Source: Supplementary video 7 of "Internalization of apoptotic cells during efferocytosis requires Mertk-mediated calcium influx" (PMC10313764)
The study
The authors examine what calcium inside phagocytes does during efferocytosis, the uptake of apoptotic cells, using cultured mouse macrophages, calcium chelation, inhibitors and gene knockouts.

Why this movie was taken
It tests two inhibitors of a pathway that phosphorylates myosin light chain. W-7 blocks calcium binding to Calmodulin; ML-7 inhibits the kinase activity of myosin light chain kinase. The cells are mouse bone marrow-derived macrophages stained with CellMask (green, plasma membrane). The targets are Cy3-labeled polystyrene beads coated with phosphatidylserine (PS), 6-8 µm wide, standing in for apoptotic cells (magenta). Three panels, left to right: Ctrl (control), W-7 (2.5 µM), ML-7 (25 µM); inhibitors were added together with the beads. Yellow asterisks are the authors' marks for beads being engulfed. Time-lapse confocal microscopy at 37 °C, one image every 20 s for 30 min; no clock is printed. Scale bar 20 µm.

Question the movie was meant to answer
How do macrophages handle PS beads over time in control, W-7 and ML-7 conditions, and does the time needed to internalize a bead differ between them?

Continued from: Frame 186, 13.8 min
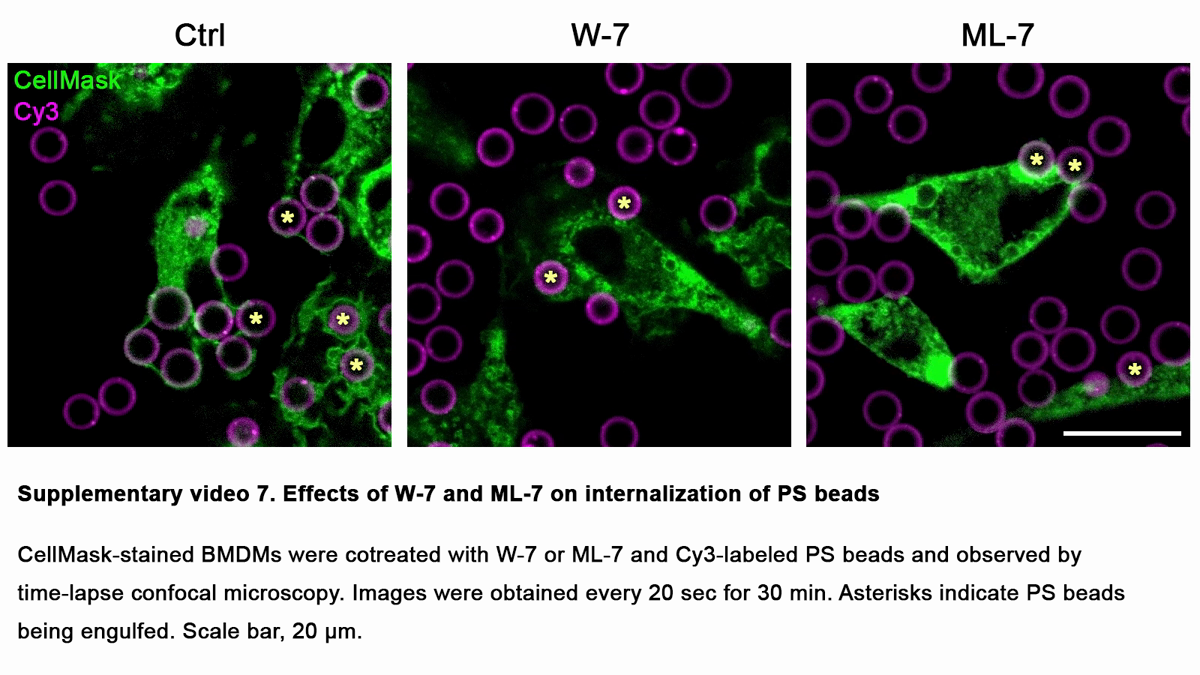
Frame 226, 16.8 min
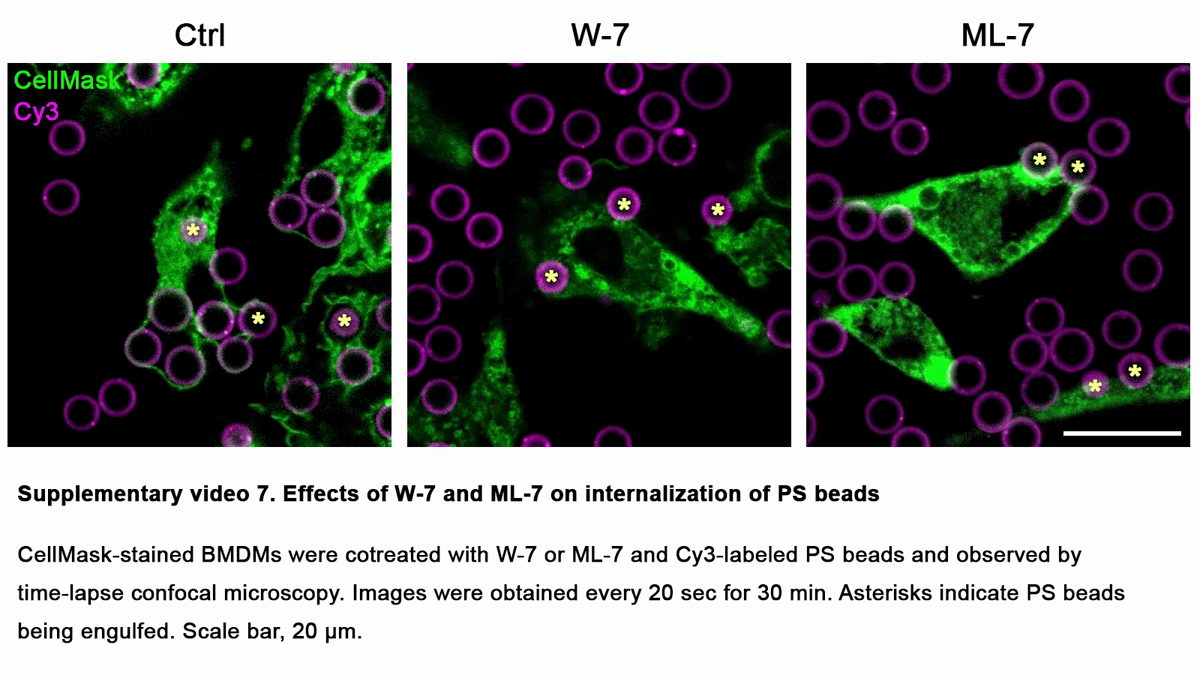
The control macrophages keep completing uptakes, while no drug-treated cell has visibly finished one. The second control macrophage's remaining bead loses its mark by 14.4 min, and the third macrophage's lower bead by about 16.3 min, still rimmed by CellMask: about 7 min each, within the earlier range. The second cell's beads continue to edge toward its body, with a thin membrane line stretched beneath them. The Cy3 signal over the central cell's body is now marked and sharpens into a small ring, so this bead is probably being taken in through the upper surface and sinking toward the section.

With W-7, the first bead reaches about 11 min, beyond the control range and strengthening the case for slowing; its second, at about 7 min, does not exceed it and has CellMask only on its cell-facing side. The right-hand W-7 cell's bead is marked by 15.9 min, although it has touched that cell since about 1.7 min.

With ML-7, the first bead persists in its CellMask cup after about 16 min, roughly twice the longest timed control uptake, and the elongated cell engages another by 14.4 min. The first cup looks nearly closed in this plane, but its neighbour's has covered less than half the bead since the start. The delay may therefore act during wrapping as well as at closure or inward movement.

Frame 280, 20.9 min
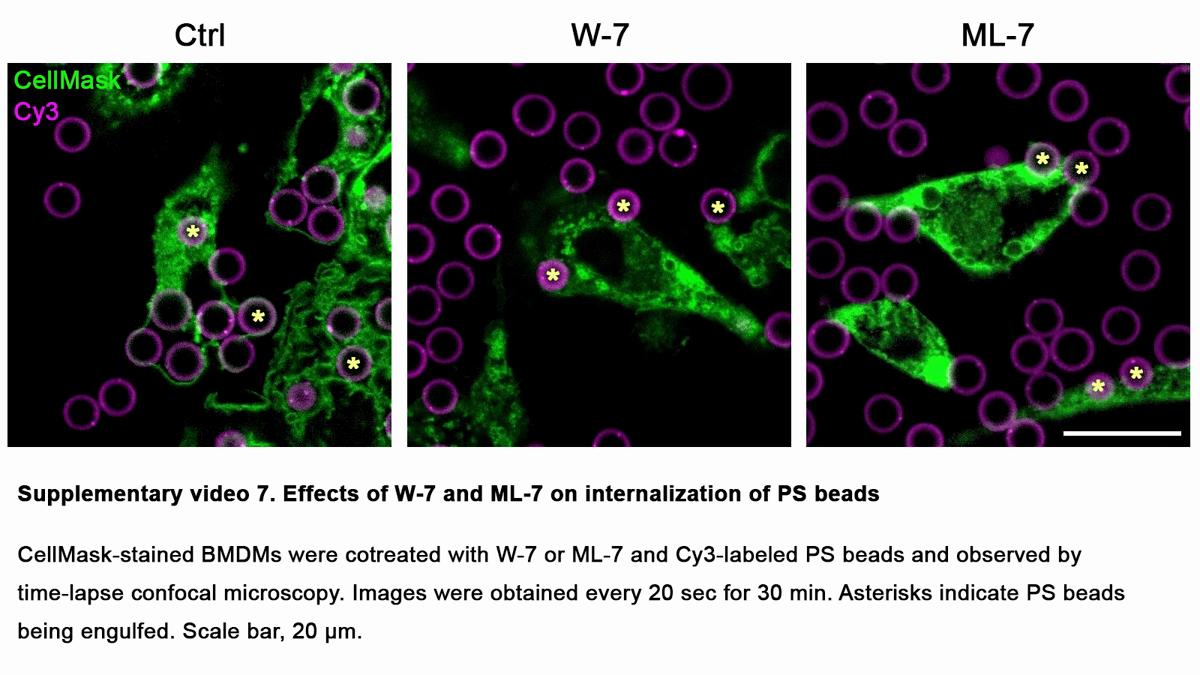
The third control macrophage enters a strong ruffling phase: from about 18.9 min it spreads a tangle of membrane folds around its beads, and by 20.2 min a flat sheet appears beside it that narrows to a strip. Local actin assembly followed by collapse would fit. Its upper bead loses its mark between 19.5 and 20.2 min, after roughly 9 to 11 min, so control uptake can be slower than earlier beads suggested. Its lower bead, which I counted as complete near 16.3 min, is marked again by 18.9 min in the same place, so that timing is doubtful. The central cell's marked edge bead widens into a CellMask-rimmed ring, probably sinking into the section.

With W-7, all three beads remain marked, the first for about 15 min, still beyond this wider control range; the second, at about 11 min, is not clearly slow. With ML-7, the first bead stays at the border after about 20 min. Delayed completion remains best supported there.

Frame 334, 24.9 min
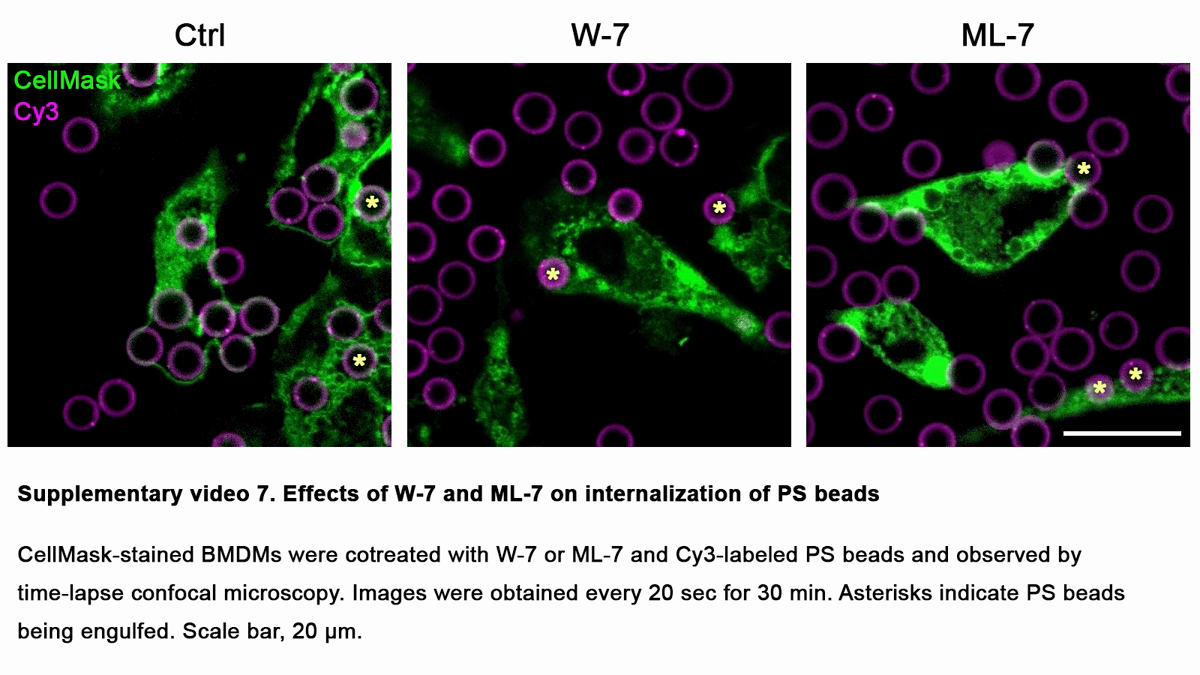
Completion has now been marked under both inhibitors, so they appear to delay engulfment rather than abolish it. The ML-7 cell's first marked bead, in the thick CellMask cup, loses its mark between 24.2 and 24.9 min, after about 24 min, while still at the cell border. In the same interval the main W-7 cell's second bead, at its upper margin, loses its mark after about 15 min. CellMask covers only about a third of its outline, on the cell-facing side, and hardly changes as the mark goes, so full closure is not resolved; its first bead remains marked after about 19 min.

The central control macrophage probably completes both its edge bead and its body bead by 24.2 min, about 11 min and 9 min after marking. Control uptake is therefore not uniformly fast, but the timed control beads still finished sooner than either drug-treated one. Residual myosin activity or slower actin-driven closure could explain late completion under the drugs.

The third control macrophage's folds flatten and its side sheet fragments, probably as actin disassembles, while its lower bead remains marked. Its neighbour engages another bead by 21.5 min.

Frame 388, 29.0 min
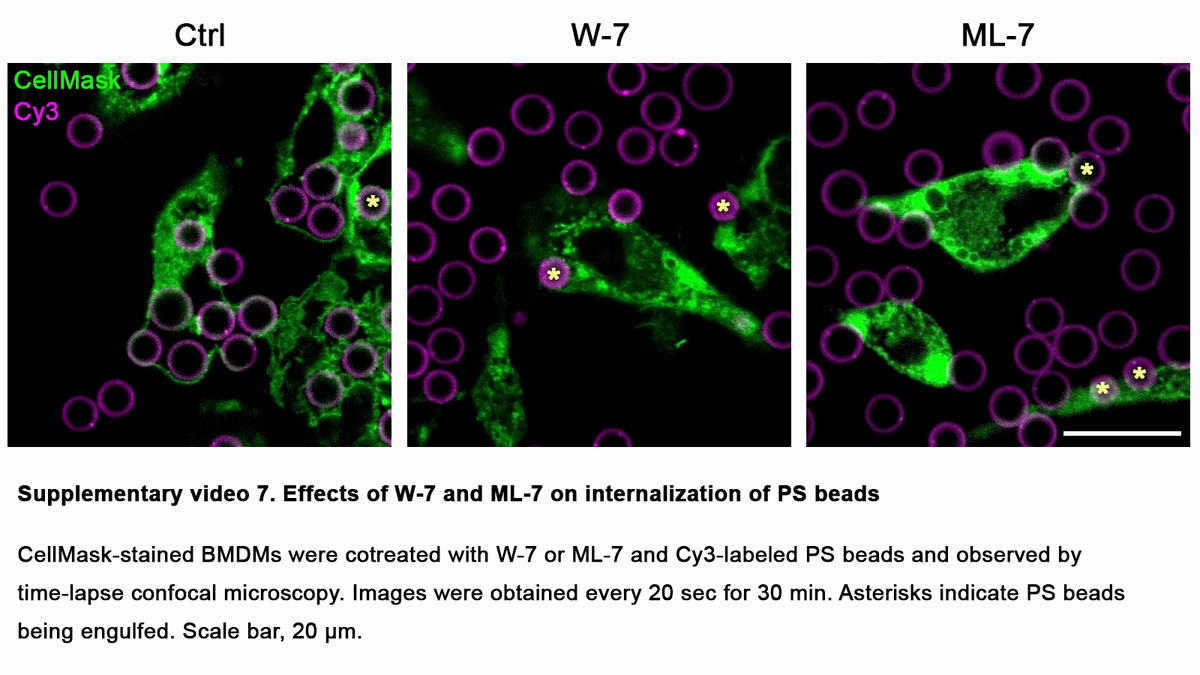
The third control macrophage has probably finished its lower bead, which loses its mark by 25.6 min, 6 to 7 min after being re-marked. If the earlier loss was not true completion, this uptake instead took about 16 min, overlapping the W-7 bead that finished after about 15 min. The same cell then extends a thin, folded sheet between about 26 and 29 min, toward the central cell's bead-filled edge. New actin assembly probably drives it, so uptake has not exhausted its capacity to protrude. Its neighbour's bead remains marked after about 7.5 min, within the usual control range.

Neither drug group completes another uptake. With W-7, the remaining beads have been marked for about 23 and 13 min; with ML-7, about 20, 20 and 15 min. Cells therefore bind and begin engulfing PS beads under both inhibitors but finish late, consistent with Calmodulin and myosin light chain kinase promoting internalization. In other macrophage work with antibody-coated targets, blocking myosin II left many cups more than 90% complete but unclosed [PMC8585483]. The first ML-7 cup resembled that, but the second ML-7 bead is still rimmed over less than half its outline, so not every delay here looks late. Few beads, one optical section and unseen myosin activity limit that conclusion.

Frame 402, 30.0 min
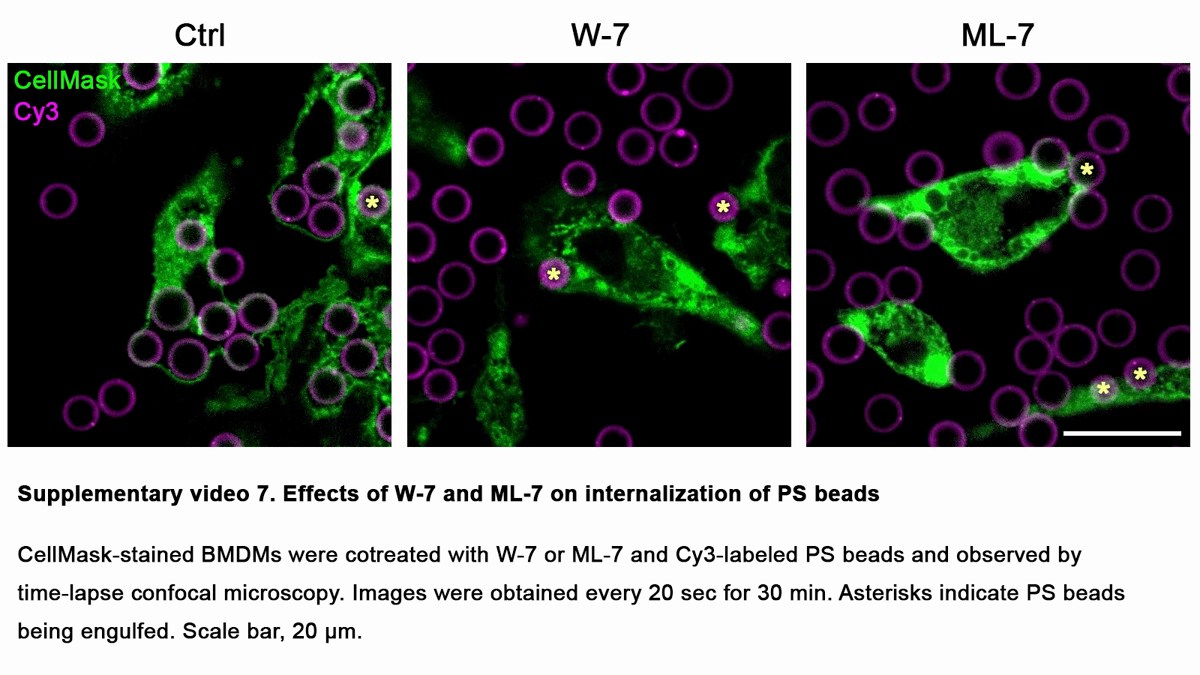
The third control macrophage is still remodelling its margin as the movie ends. The folded sheet beside its beads opens into thinner, more separated strands reaching the central cell's bead-filled edge, while a low membrane patch nearby lengthens toward it. Continued actin turnover, with local assembly and retraction together, would explain this, though parts of one sheet entering and leaving the section could look similar. The sheet reaches beads already held by the central cell, and none is newly marked, so this protrusion is not visibly a new uptake.

No bead loses its mark in any condition. The neighbouring control bead reaches about 8.5 min, still within the control range. The two W-7 beads stand at about 24 and 14 min, and the three ML-7 beads at about 21, 21 and 16 min, all unfinished. These unfinished uptakes reinforce the delay, since binding and CellMask-positive contacts persist. They do not place it at one step: the ML-7 bead beside the finished one is still rimmed on its cell-facing side only, which is stalled wrapping, whereas the finished bead spent about 15 min almost encircled. Slow wrapping, cup closure and inward pulling by myosin may all contribute and cannot be separated here.

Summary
Macrophages recognise PS on the beads and extend membrane around them, probably by actin assembly. Calmodulin and myosin light chain kinase, by switching on myosin II, could then help close the cup or pull it inward.

Control cells wrapped beads at once. The central cell had four marked beads and was reaching for a fifth by 3.7 min, and its first completions, judged by loss of the authors' mark, came by 4.4 to 9.9 min. About eleven control uptakes finished by 25.6 min. Eight with both ends clear took about 5 to 11 min; one re-marked bead may have taken about 16 min. Cups could also thin and be rebuilt within about a minute.

With W-7, marking began by 6.1 min. One of three marked beads finished near 24.9 min, after about 15 min. The earliest was still marked after about 24 min.

With ML-7, marking began by 0.7 min, but only one of four beads finished, after about 24 min.

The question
Largely yes. Control macrophages usually internalized beads within 5 to 11 min (8.1, 10.8 and 24.2 min). Cells under either inhibitor bound beads and began engulfing them, but each group finished only one, after about 15 min (W-7) and 24 min (ML-7), and five treated beads were still marked at 30.0 min after 14 to 24 min. All seven treated beads thus outlasted the eight clearly timed controls; only the uncertain control bead overlaps W-7. This fits Calmodulin and the kinase promoting internalization. In the study's kinase-knockout movie (J774A.1 cells), three timed beads also took long, about 18 to 21 min.

Which step is slowed is not settled. One ML-7 bead sat almost encircled for about 15 min, like the unclosed late cups reported after myosin II inhibition with antibody-coated targets [PMC8585483], but its neighbour stayed less than half rimmed. Several treated beads also touched a cell for 7 to 14 min before being marked, as did a few controls. Few cells, single sections and author-judged endpoints limit the conclusion; phosphorylated myosin and cup sealing are not seen.

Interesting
The central control cell's first beads took about 4 to 7 min, its later two about 9 to 11 min. Loading may deplete spare membrane or actin. Low confidence: the first time is a minimum, and entry site also differed. Test by counting prior uptakes per cell and measuring membrane tension.

Inward transport continues after a bead loses its mark, and differs between cells. The second control macrophage's three beads move about 5 to 6 µm toward its body by 30.0 min, partly after completion, while the central cell's completed edge beads move only about 1 to 3 µm. Closure may be separable from transport, or some cups may be unsealed. Confident in the movement, low in sealing. Test with an impermeant probe that labels only exposed beads, plus 3D imaging and phagosome maturation markers.

The two larger ML-7 cells lose their drawn-out ends and become smoother and rounder by 30.0 min; the upper one shows conspicuous unstained vacuoles, already present by 3.7 min. Margins also quieten in the main W-7 cell and the central control cell, so reduced ruffling is not specific to the drugs. Other contractile routes may persist under ML-7: in retinal pigment epithelium the kinase MRCKβ activates myosin II during phagocytosis [PMC9485704]. Fairly confident in the shape change, unsure of cause. Test with ML-7 without beads, phospho-myosin staining and fluid-phase dextran.

